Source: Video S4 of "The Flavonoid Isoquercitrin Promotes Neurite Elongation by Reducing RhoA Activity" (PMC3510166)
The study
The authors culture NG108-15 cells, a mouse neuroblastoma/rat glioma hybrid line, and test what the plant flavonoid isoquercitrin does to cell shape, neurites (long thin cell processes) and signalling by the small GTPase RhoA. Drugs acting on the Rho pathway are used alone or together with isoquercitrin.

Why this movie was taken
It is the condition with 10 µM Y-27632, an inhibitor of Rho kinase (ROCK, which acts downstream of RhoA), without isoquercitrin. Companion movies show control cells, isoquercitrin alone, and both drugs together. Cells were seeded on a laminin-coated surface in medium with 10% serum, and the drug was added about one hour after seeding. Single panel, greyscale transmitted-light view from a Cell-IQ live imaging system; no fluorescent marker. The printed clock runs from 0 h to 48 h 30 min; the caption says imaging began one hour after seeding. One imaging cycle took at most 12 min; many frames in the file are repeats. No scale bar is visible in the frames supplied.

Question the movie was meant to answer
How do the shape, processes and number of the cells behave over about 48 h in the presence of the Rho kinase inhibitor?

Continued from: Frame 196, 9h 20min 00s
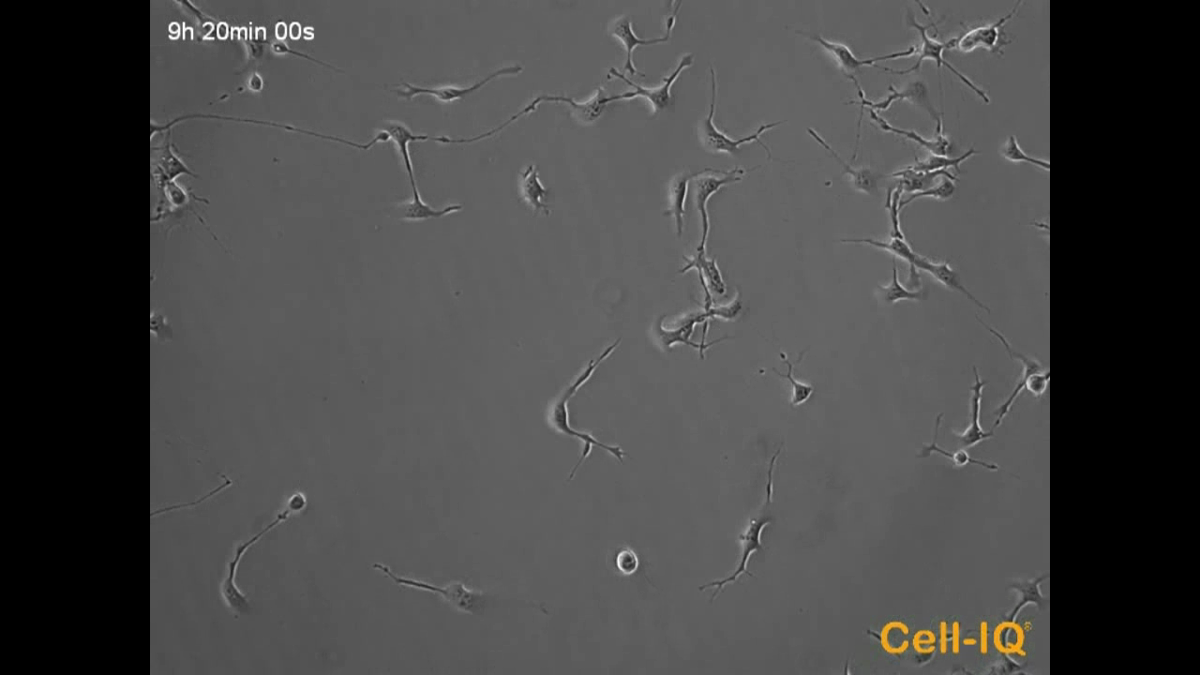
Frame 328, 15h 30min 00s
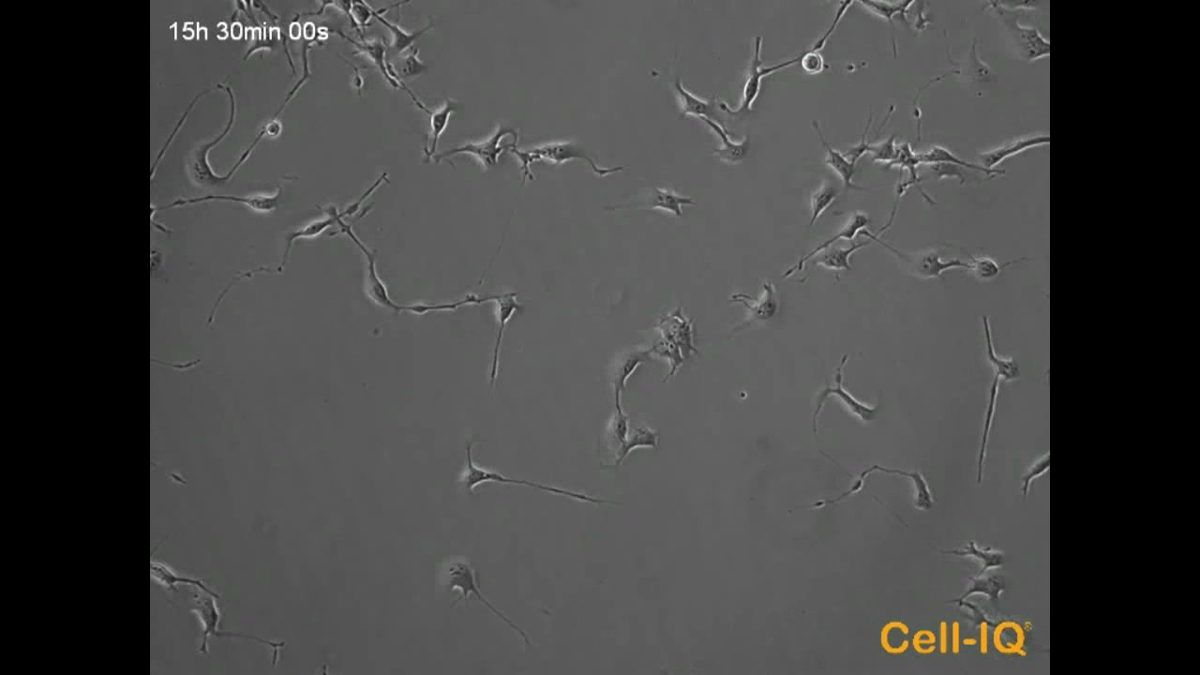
One division can be followed here to the parting of the daughters. The cell left round at 9 h 20 min is two touching spheres at 9 h 50 min, flattens at 10 h, and by 10 h 20 min has become two mirror-image cells with arms, joined by a strand. They crawl apart, and by 11 h the strand no longer reaches across, so separation is probably complete. The bent cell above it rounds up at 9 h 50 min with thin processes still attached, loses them by 10 h, furrows by 10 h 30 min and has respread by 11 h. Another doublet appears by 12 h 20 min. Residual myosin activity therefore suffices for repeated furrowing, and rounding removes processes in stages, after which daughters grow new ones.

Links between cells last for very different times. The far end of a long strand lets go of the crowded side between 11 h 10 min and 11 h 20 min, leaving a line of beads, but the rest remains as a free-ended process an hour later. A second very long strand is still visible after three hours. In contrast, another cell holds a straight process many body lengths long at 12 h 20 min and has lost it half an hour later. Cells at 15 h 30 min are still mostly bipolar or single-tailed, with another round one tethered to neighbours, its outcome open. Migration across the field's edge prevents a firm growth estimate.

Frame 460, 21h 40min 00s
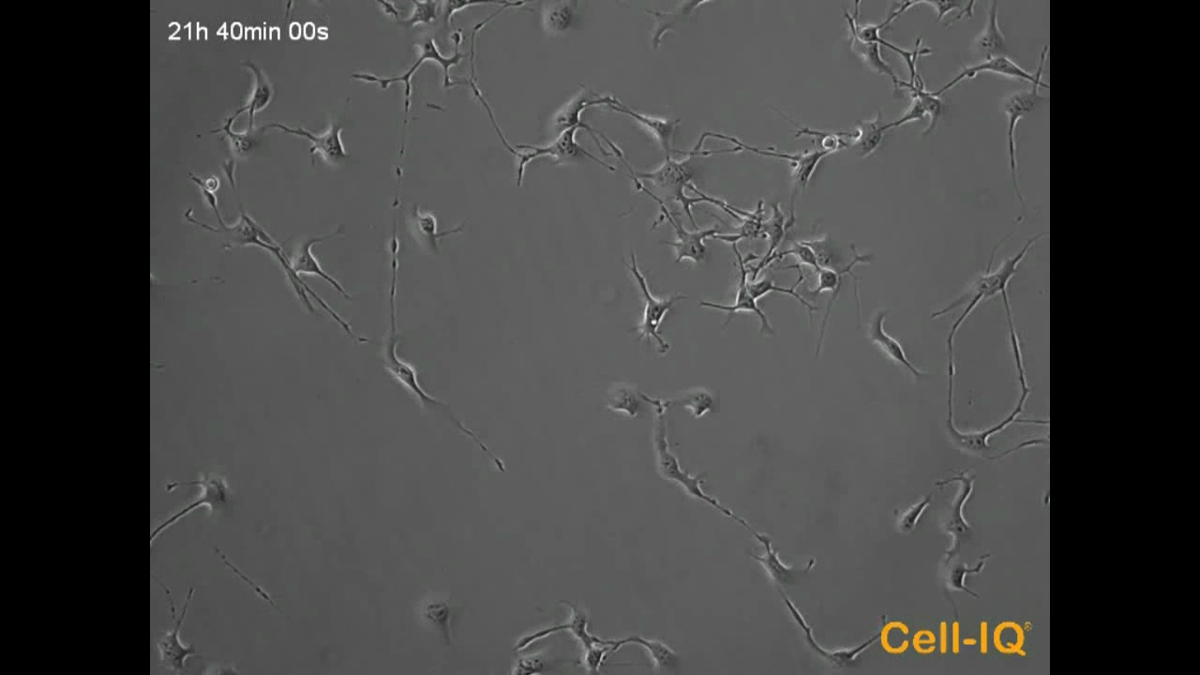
Cells are turning their contacts into an open, many-armed network without settling in place. The group beside mid-field stays compact, with arms radiating outward, until about 18 h 30 min, then loosens; by 21 h 40 min its cells are separate bodies joined by branched processes. Protrusive actin probably keeps starting new arms, while low ROCK-driven tension leaves old contacts uncleared.

Two cells on the far side lie against each other at 20 h 20 min. One becomes a convex-fronted crescent and crawls steadily away for over an hour, while the flanks of its rear stay attached to the other cell and are drawn out into two strands many body lengths long. Crescents can therefore crawl away faster than their flanks release, and these long processes are made by displacement of the body.

Within the network, a cell is already a sphere at 20 h 10 min with two processes still in place. It becomes a touching pair by 20 h 50 min and two spread cells by 21 h 40 min, and one thin thread beside it lasts throughout. Mitotic rounding thus begins before all processes are cleared. In contrast, one isolated cell loses its tail by 17 h 30 min and stays compact and nearly stationary for hours.

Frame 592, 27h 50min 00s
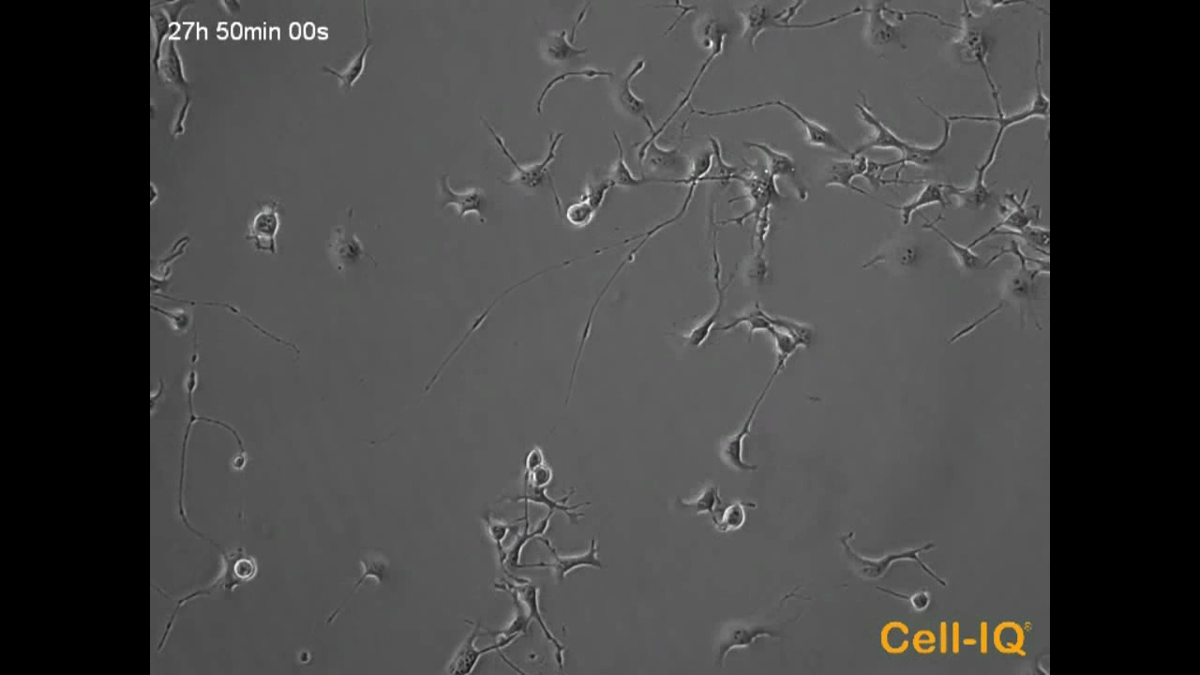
The cells' very long processes can again be traced to crawling. At 25 h 40 min, a crescent cell below the network trails two fine strands. Over the next two hours its body moves up into the network while the strands' far ends and swellings stay almost where they were, so the strands lengthen by body displacement rather than tip growth. Far laminin adhesions probably hold while low ROCK-driven tension fails to retract the flanks.

At the lower edge, two neighbouring cells round up one after the other by 24 h 40 min, so the doublet they form is not yet a division product. Three rounded bodies are present by 25 h, as one of them cleaves, and spread, multi-armed cells replace them by 26 h. Neighbours that round together may be sisters from the previous cycle.

Several cells are round at 27 h 50 min, some paired or resting against spread neighbours, and many are probably mitotic. Roundness alone is not proof, however. A small sphere in the network stays round for more than four hours, shifted about beside spread cells without dividing, and another small, tailed sphere has stayed round for over an hour. These are too slow for the ordinary divisions seen here and may be poor spreaders, arrested or failing. The network keeps exchanging contacts.

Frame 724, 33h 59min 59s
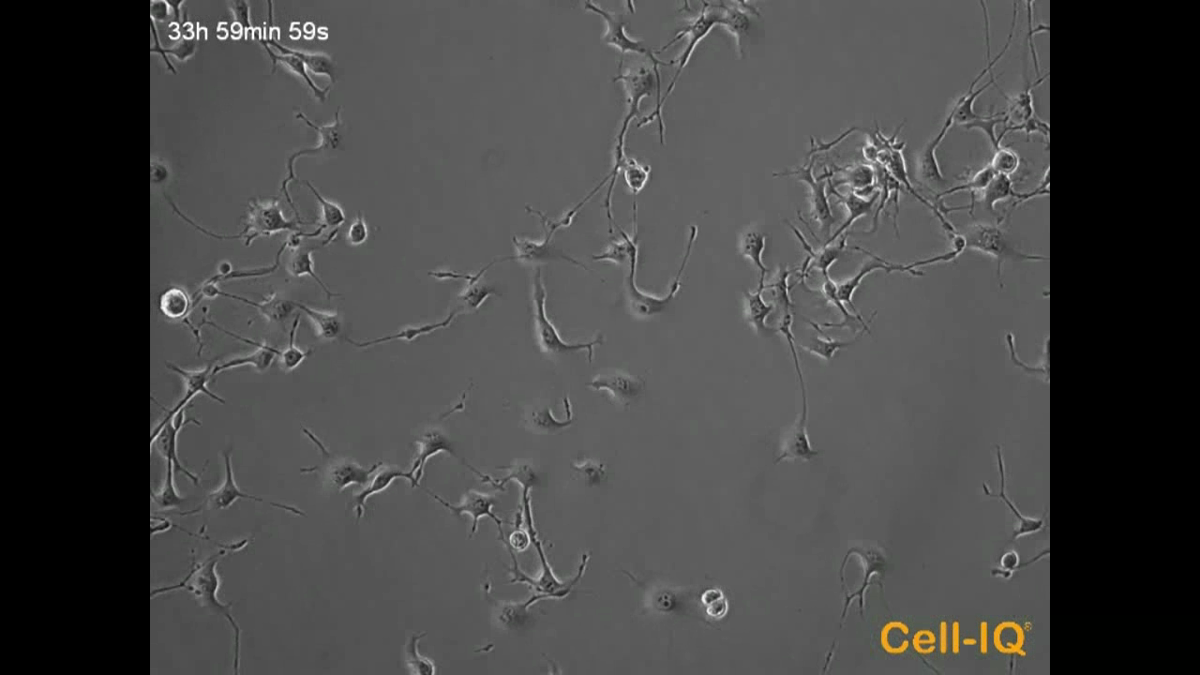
Division is now the main driver of change in the network, and its pace varies widely between cells. Two large cells there are round by 30 h 40 min and stay so for about two hours. A dark bar crosses one of them from about 31 h 10 min, probably chromosomes held at a metaphase plate, so its delay seems to lie before anaphase. It becomes two-lobed at 32 h 40 min and a touching pair ten minutes later; the other is a pair by about 33 h. A smaller neighbour goes from sphere to pair within about 20 minutes. Perhaps the large cells carry extra chromosomes, which would slow spindle alignment; a drug effect cannot be excluded. By 34 h much of this area is a crowded knot of spread cells with short arms, probably including respreading daughters, and a fresh round pair below shows that division continues. Residual myosin activity evidently suffices for rounding and furrowing even after a long wait.

The two long strands left by the crawling cell have faded to fragments by about 29 h 50 min, so weak ROCK-driven tension probably delays their release rather than preventing it.

The small tailed sphere stays nearly round for all six hours, drifting only slightly. It shows no furrow, so it is either failing or a poor spreader; roundness alone overcounts dividing cells.

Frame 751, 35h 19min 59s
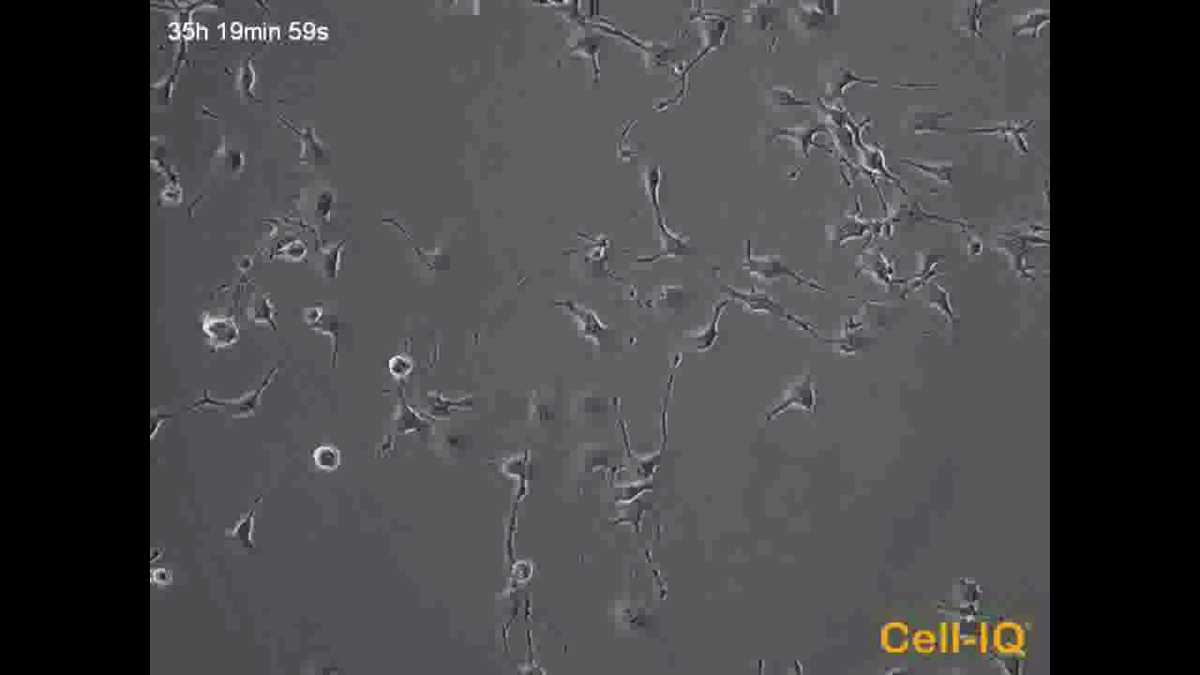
Cells move through rounding, cleavage and respreading in ROCK inhibitor, with each step now close to directly visible. The fresh round pair near the lower edge flattens between 34 h 10 min and 34 h 20 min and has arms ten minutes later, supporting the earlier reading of division. Near the opposite edge, a large sphere becomes a two-lobed pair within ten minutes, so furrowing can be fast, presumably using residual myosin activity. That pair stays compact and by 34 h 50 min looks like a single body; the daughters may overlap or the furrow may have regressed, which these frames cannot separate.

An armed cell in the lower chain rounds up by 34 h 50 min, keeps thin remnants briefly and loses them by 35 h, consistent with mitotic entry. Another round cell has since appeared nearby.

The crowded knot loosens into elongated cells. Compression in the latest frame hides fine processes, so missing links there are not evidence of retraction.

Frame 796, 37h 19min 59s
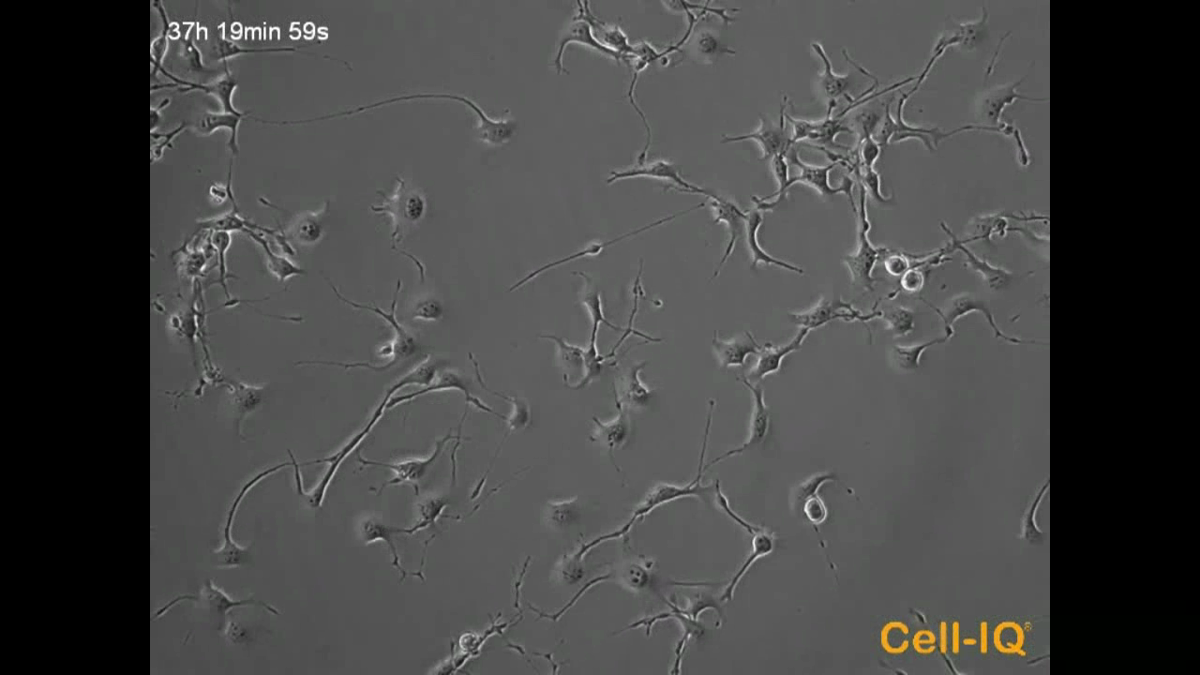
Cells keep dividing one after another, and most complete rounding, furrowing and respreading within about an hour or so despite ROCK inhibition. One mid-field cell is round at 35 h 50 min, two touching spheres by 36 h 30 min and spread by 37 h. Two spheres on the near side and one in the network follow the same course at staggered times, so residual myosin activity, perhaps sustained by other myosin kinases, evidently supports furrowing. The network holds another fresh round pair. The body whose fate was ambiguous after furrowing has become a crowded, many-armed mass, fitting respreading daughters but not excluding furrow regression.

Spread cells keep crawling away from their tails. One draws out a very long, thin process as its body moves off. Another's tail shrinks to a short curved remnant apparently separated from its now disc-like body, suggesting that a rear held by adhesion can break as well as retract, although a fine link could be invisible.

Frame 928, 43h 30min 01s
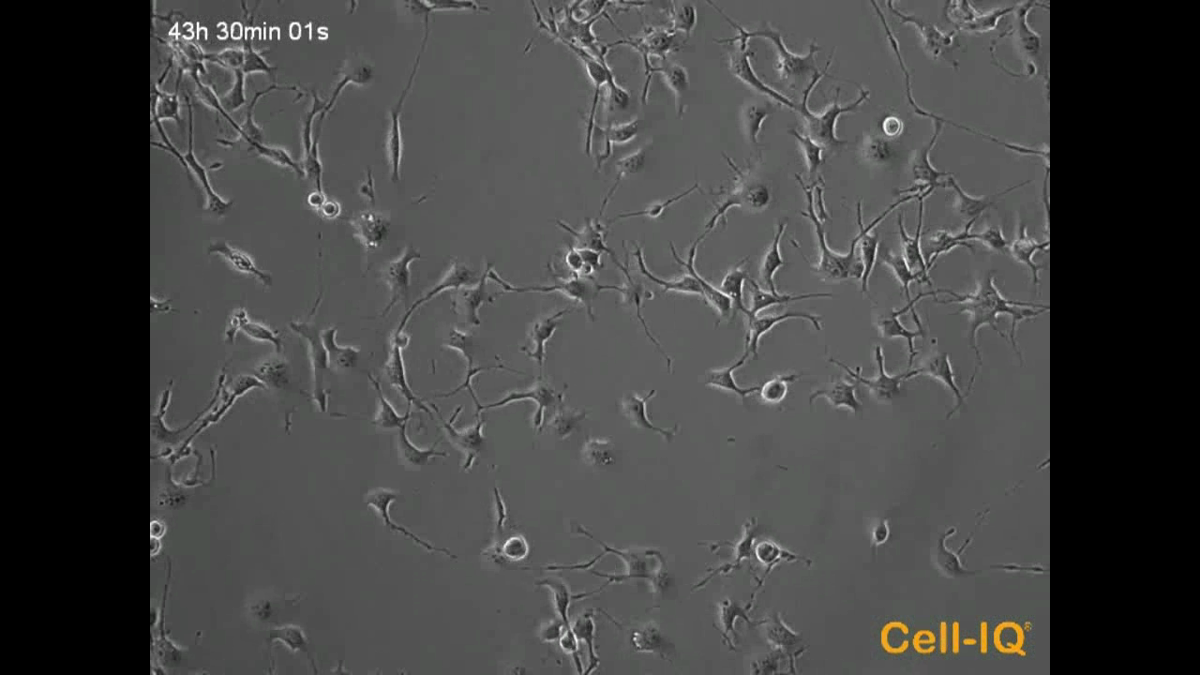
The population keeps dividing in ROCK inhibitor, and neighbours often do so together. Two adjacent cells are spheres at 38 h 40 min; one cleaves by 38 h 50 min and the other by 39 h, leaving a cluster of four small spheres that has respread by 39 h 30 min. Such close timing suggests sisters still in step from the previous division. Near the lower edge another adjacent pair of cells rounds up, and one of them cleaves at 40 h 20 min, giving three bodies; its daughters respread within an hour, while the third body stays round for over two hours.

An isolated case can be followed separately. A small, long-armed cell pulls in its arms by 39 h, remains a bare sphere until about 39 h 50 min, and is replaced by two mirror-image cells by 40 h 10 min. Residual myosin activity therefore still drives rounding and furrowing, and fresh adhesion to laminin rebuilds the arms. Spheres or doublets appear at every time sampled, so cycling is sustained and unsynchronised across the field.

Migration spreads the extra cells. The dense knot opens into loops and then separate angular cells, and linked groups now reach across mid-field; net arrival could contribute too. The cell with the very long process moves on by 38 h 20 min, leaving a faint strand that seems to stop short of it and has largely gone by 39 h 30 min, consistent with a tail that broke or was released late.

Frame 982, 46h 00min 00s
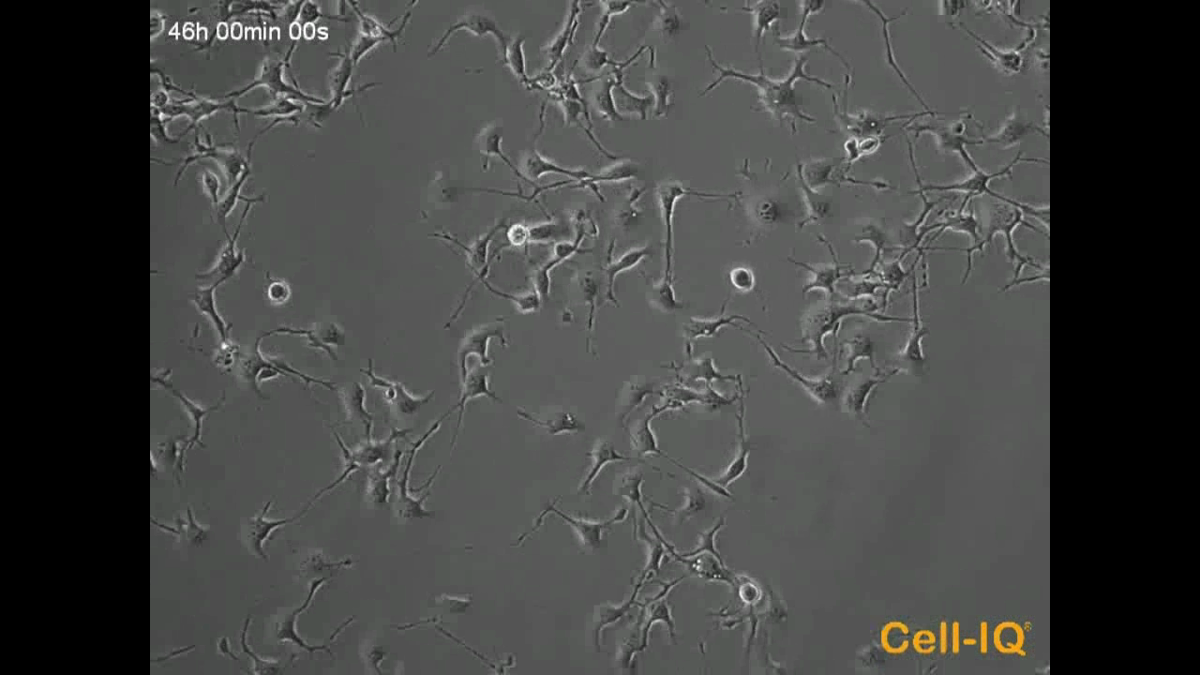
Cells still divide late in ROCK inhibition, and daughters can be seen to part. On the side nearer the first crowded network, a sphere becomes a touching doublet at 43 h 20 min, two small tapered cells by 43 h 50 min, and two bodies joined only by a thin process at 44 h. Ten minutes later no link is visible, so separation is probably complete. Near the lower edge, a sphere splits by 43 h 50 min and no doublet remains by 44 h 20 min. Residual myosin activity probably suffices for furrowing, with midbody machinery then completing separation.

One cell behaves differently. On the far side, a small sphere that has been round for more than three hours is joined at 43 h 50 min by a spread neighbour that rounds up against it. The small sphere then breaks up between 44 h 20 min and 44 h 40 min into two still smaller spheres, which remain compact past an hour while the neighbour elongates. A much delayed division or the fragmentation of a failing cell could explain this. Meanwhile, an isolated bent cell becomes a bare sphere between 45 h 40 min and 46 h, its outcome open.

Crawling also continues to reshape the network. A clearing opens beside the dividing cells as a long spindle leaves its position, and a strand across it fades by 46 h, again fitting delayed tail release.

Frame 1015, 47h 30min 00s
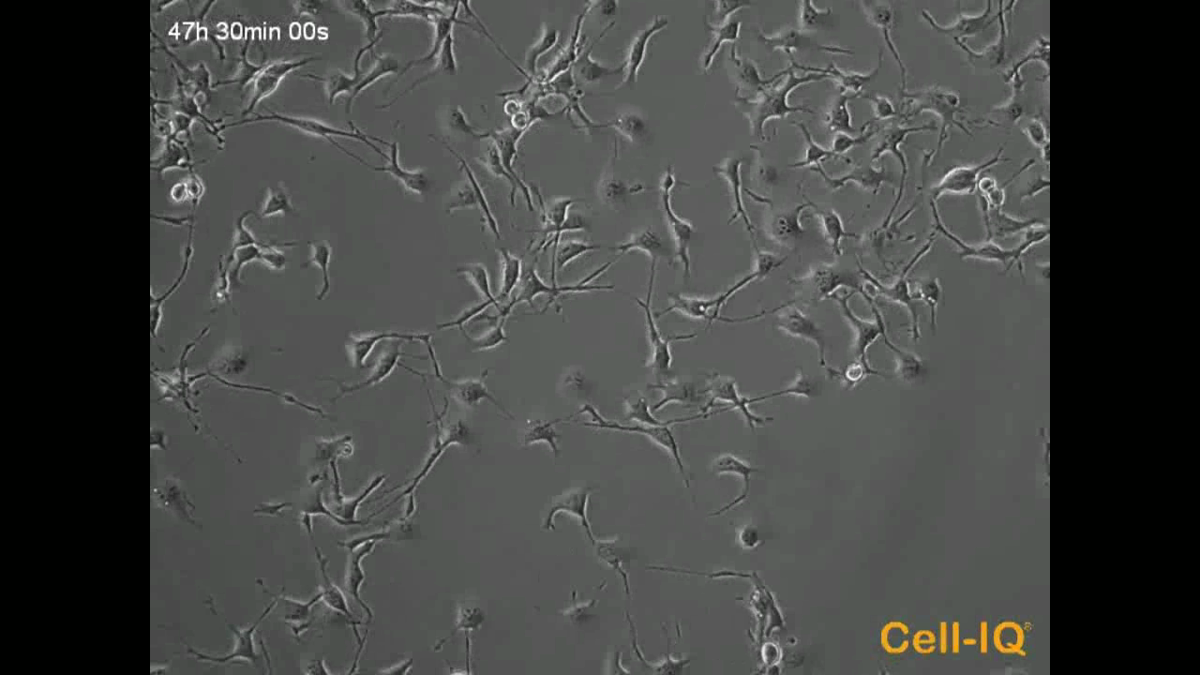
Cells still divide almost two days into ROCK inhibition, and two neighbours do so almost together. A spread cell moves up to the lone sphere in the clearing by 46 h 20 min and rounds up against it by 46 h 30 min, so the touching pair at that moment is two different cells. The original sphere then cleaves, giving one large and two small spheres from 46 h 40 min. Its daughters begin to flatten at 47 h 10 min, the larger neighbour becomes two small spheres by 47 h 20 min, and by 47 h 30 min only small, spread cells remain. Two ordinary two-way divisions, offset by about 40 minutes, explain the three unequal spheres. The neighbours may be sisters still near the same point of the cycle.

Other divisions also look ordinary. The second lone sphere pairs by 46 h 10 min and gives two separate, armed cells by 46 h 50 min. A cell bordering the clearing stays round for about 40 minutes, then shows two lobes within ten, so residual myosin evidently still supports furrowing. The lower sphere, however, remains round for the full 90 minutes, its fate open.

Meanwhile a cell crawls from the network into the clearing, with a long spindle strung out behind it and thin strands keeping contact.

